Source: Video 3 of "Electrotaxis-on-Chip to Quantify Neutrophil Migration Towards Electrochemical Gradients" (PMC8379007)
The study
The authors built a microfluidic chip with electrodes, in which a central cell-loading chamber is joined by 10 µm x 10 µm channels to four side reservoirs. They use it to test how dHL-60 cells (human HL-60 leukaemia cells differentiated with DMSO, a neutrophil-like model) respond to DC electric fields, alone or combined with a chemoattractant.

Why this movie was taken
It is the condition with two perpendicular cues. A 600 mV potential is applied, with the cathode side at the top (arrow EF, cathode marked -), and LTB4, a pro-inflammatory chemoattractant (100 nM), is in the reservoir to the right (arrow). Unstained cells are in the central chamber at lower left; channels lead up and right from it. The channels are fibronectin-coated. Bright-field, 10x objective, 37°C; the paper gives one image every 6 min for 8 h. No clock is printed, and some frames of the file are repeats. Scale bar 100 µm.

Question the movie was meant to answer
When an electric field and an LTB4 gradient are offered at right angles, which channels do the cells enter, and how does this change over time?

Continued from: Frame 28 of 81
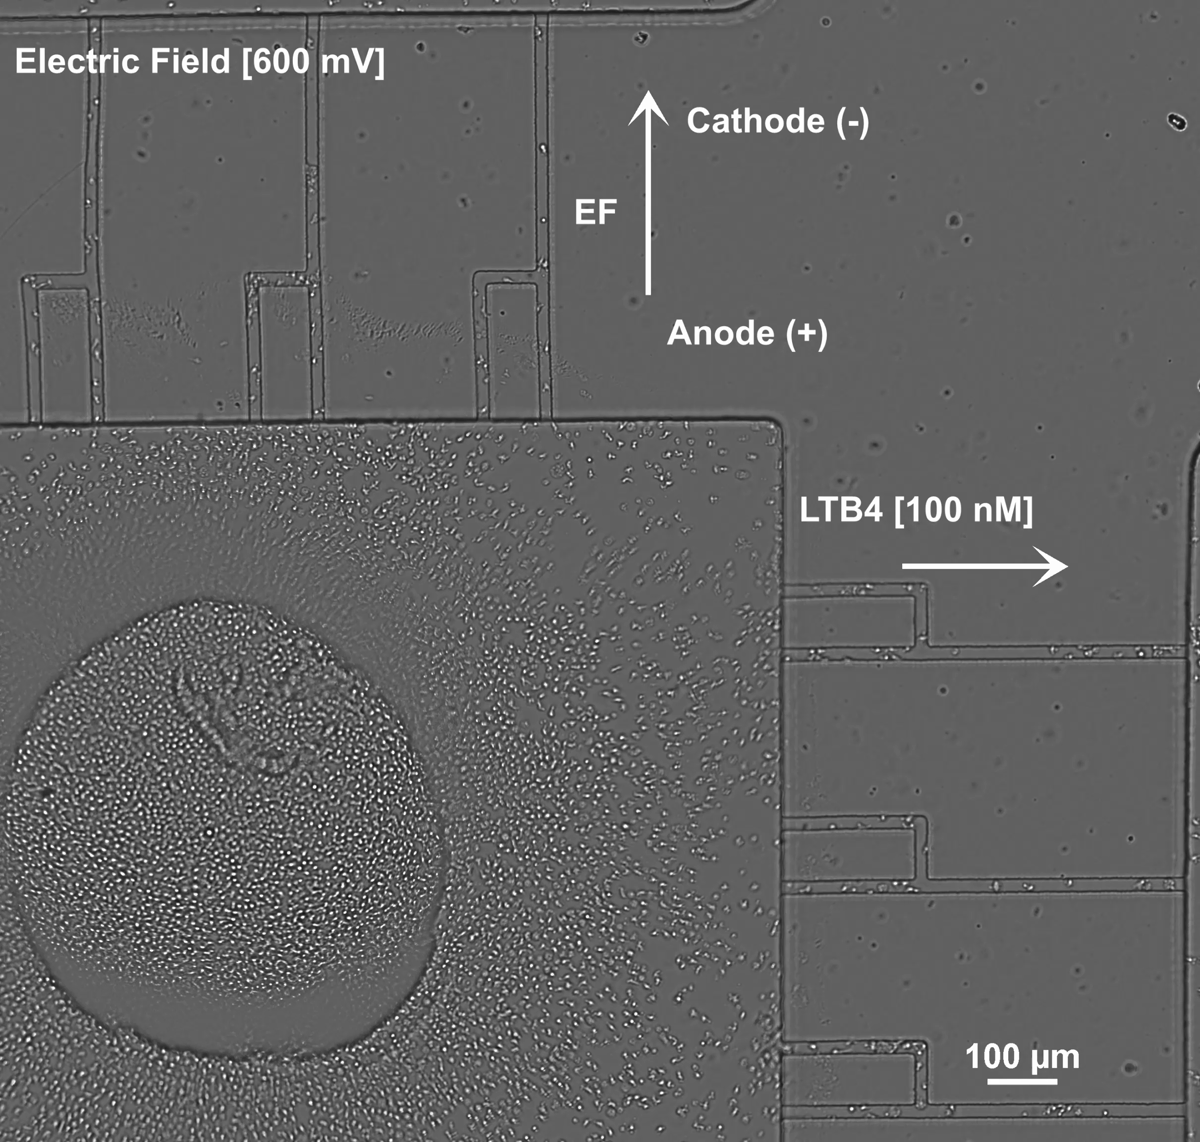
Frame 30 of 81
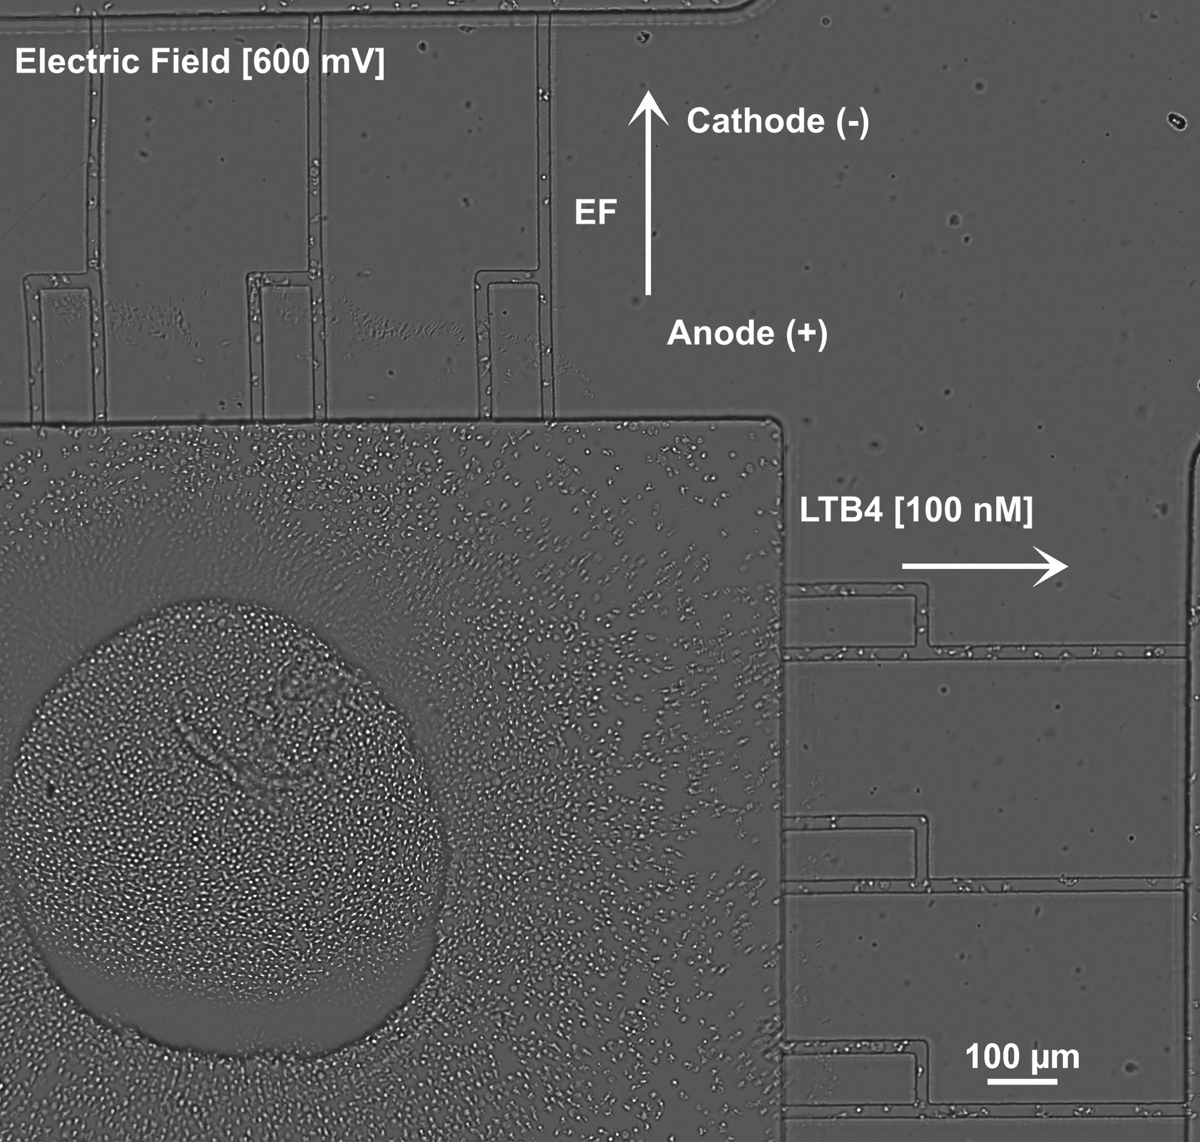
The dHL-60 cells give another clear case of movement toward the cathode. In the channel nearest LTB4, a body advances in two similar steps. If it is one cell, it covered roughly 75 µm in about 12 min, near 6 µm/min, extending its previous run, and it ends beside a second body. Other cells follow behind. Sustained progress fits a field-biased front, although a confined cell can also persist by chance. The middle channel cannot show a matching run freely, because its loop corner and straight segment still hold lodged bodies that have not moved since the first frame; the farthest channel shows none.

On the LTB4 side, the uppermost loop repeats its cycle. The entry-leg group reached the far bend and then the connecting leg, while other bodies occupy the entry leg behind. BLT1-guided transit involves many more cells here. The clump at the lowest mouth remains.

The line below the chamber corner has loosened again. Many nearby cells are elongated diagonally between the two cues, suggesting combined guidance, but outward spreading from the port would give a similar alignment. The loaded crowd remains dense.

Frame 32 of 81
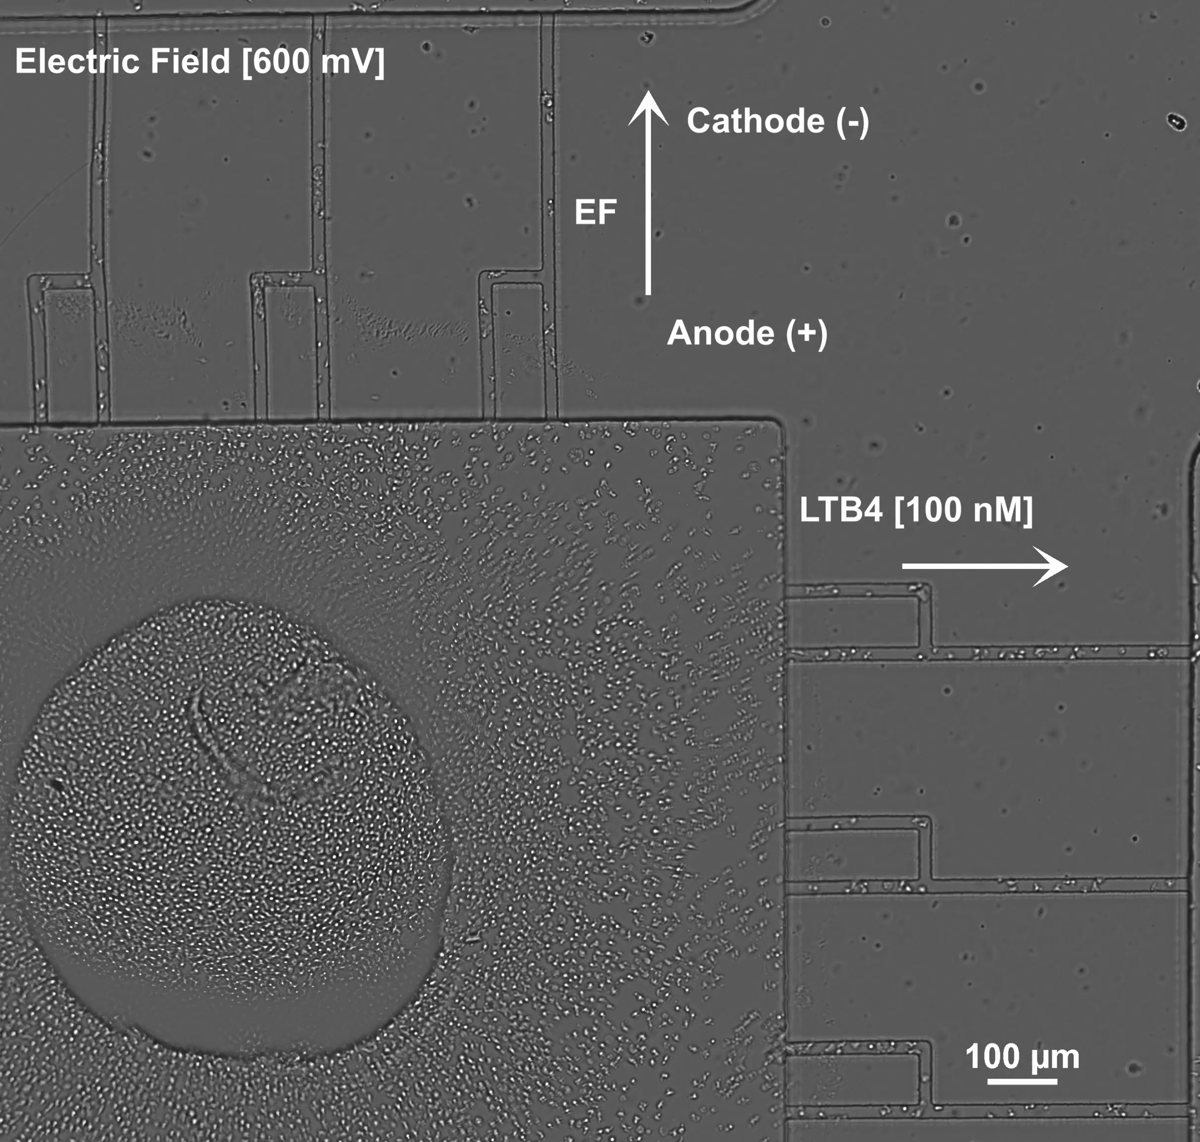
The dHL-60 cells keep up traffic toward LTB4, while the cathode-side run becomes hard to follow. In the cathode channel nearest LTB4, two bodies came close to the reservoir, roughly 45-85 µm beyond the previous leading group. One image later none was seen there, and a group sat back near the earlier leading position. Either the leaders went on into the reservoir and others took their place, or they turned back; one interval cannot decide, so this is not a simple stall. Bodies now occupy that channel's chamber-side leg, probably new entrants. In the middle channel, cells have stacked up again behind the lodged round body, with one beyond it.

On the LTB4 side, the uppermost loop's connecting leg has cleared while bodies reach the far bend behind it, repeating the BLT1-guided relay. Bodies also lie nearer the reservoir in the middle straight channel, and the straight LTB4 channels are now clearly fuller than at the start. The clump outside the lowest mouth persists and the entry leg remains well filled.

The loaded crowd stays dense, with only its crease reshaped, and spread cells now crowd the cathode-facing side of the chamber more than the LTB4-facing side.

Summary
DHL-60 cells crawl with an actin-rich front and a contracting rear, and a cue biases where that front forms. LTB4 does this through BLT1; how cells sense the field is less certain. At the start most cells were in and around the port, a row already touched the LTB4-facing wall, and bodies lay in channels of both arms. Cells then spread outward from the port in all visible directions, reaching the nearer cathode-facing wall from about 1.2 h (frame 13, at 6 min per frame; I found no repeated frames) and thickening beside the LTB4-facing wall from about 2 h (frames 20-22). The loaded crowd stayed dense. From frame 8 cells queued and advanced in the LTB4 channels, and from frame 16 some rounded the loop bends, with others following. In the cathode channel nearest LTB4, a pair of bodies ran about 125 µm to the reservoir end (frames 17-24) and another body advanced about 6 µm/min (frames 25-30). The middle cathode channel was partly obstructed throughout. From about 5.5 h (frame 57 on), more cells were rounded, those in the LTB4 channels drifted back toward the chamber, and those in the cathode channel nearest LTB4 edged toward the cathode.

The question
Cells enter both arms, and the balance changes. Over the first 3 h LTB4 channels gain most: the occupied fraction of their straight channels rises from about 15% to 40% by frames 29-32, while the two cathode channels I could measure reliably go from about 16% to 21%. This is despite more cells standing beside the cathode-facing wall (about 240 µm from the port, against 480 µm for the other). After that the LTB4 channels empty to about 24% by the end, and the two cathode channels reach about 32%. The wall row seen in frames 1-8 is a loading effect, not a response. Cathode-ward bias is visible in the nearest channel: among short steps in frames 17-33, 31 went toward the cathode and 9 back. Fast cells cannot be paired at 6 min, and there is no field-off or LTB4-free version of this layout. In the companion recordings without LTB4, cathode channels held few cells at 3 h and more at 8 h, and anode-side channels stayed almost empty, but few cells stood at their mouths. So LTB4 leads early and cathode-side occupancy overtakes it late; how much of the late shift is electrotaxis is open.

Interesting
First, late in the movie (frames 57-81) rounded cells in the LTB4 channels move back toward the chamber at up to about 5 µm/min, while rounded cells in the cathode channel nearest LTB4 move on at about 1-1.5 µm/min, often keeping their spacing. Round shape and shared motion suggest passive drift in a slow flow, perhaps helped by the field, more than crawling; loss of the LTB4 gradient with reversal is an alternative. I am fairly sure of the motion, not the cause. Tracer beads, or switching the field off, would test it.

Second, the middle cathode channel contains a large round body, with a neighbour, that keeps its place from the first frame to the last, and its loop corner is packed with bodies that do not move through at least frame 32. Cells stack up on the chamber side and only a few pass. They are probably lodged dying cells or debris. Poor progress there is therefore weak evidence against electrotaxis. A viability dye would help.

Third, small clumps and chains form near the cathode-facing wall and loosen within a few images (frames 17-23), as that zone fills with cells. They could reflect brief adhesion or LTB4 relay. I am moderately sure they are transient. Blocking LTB4 synthesis, or separately β2 integrins, would distinguish these.

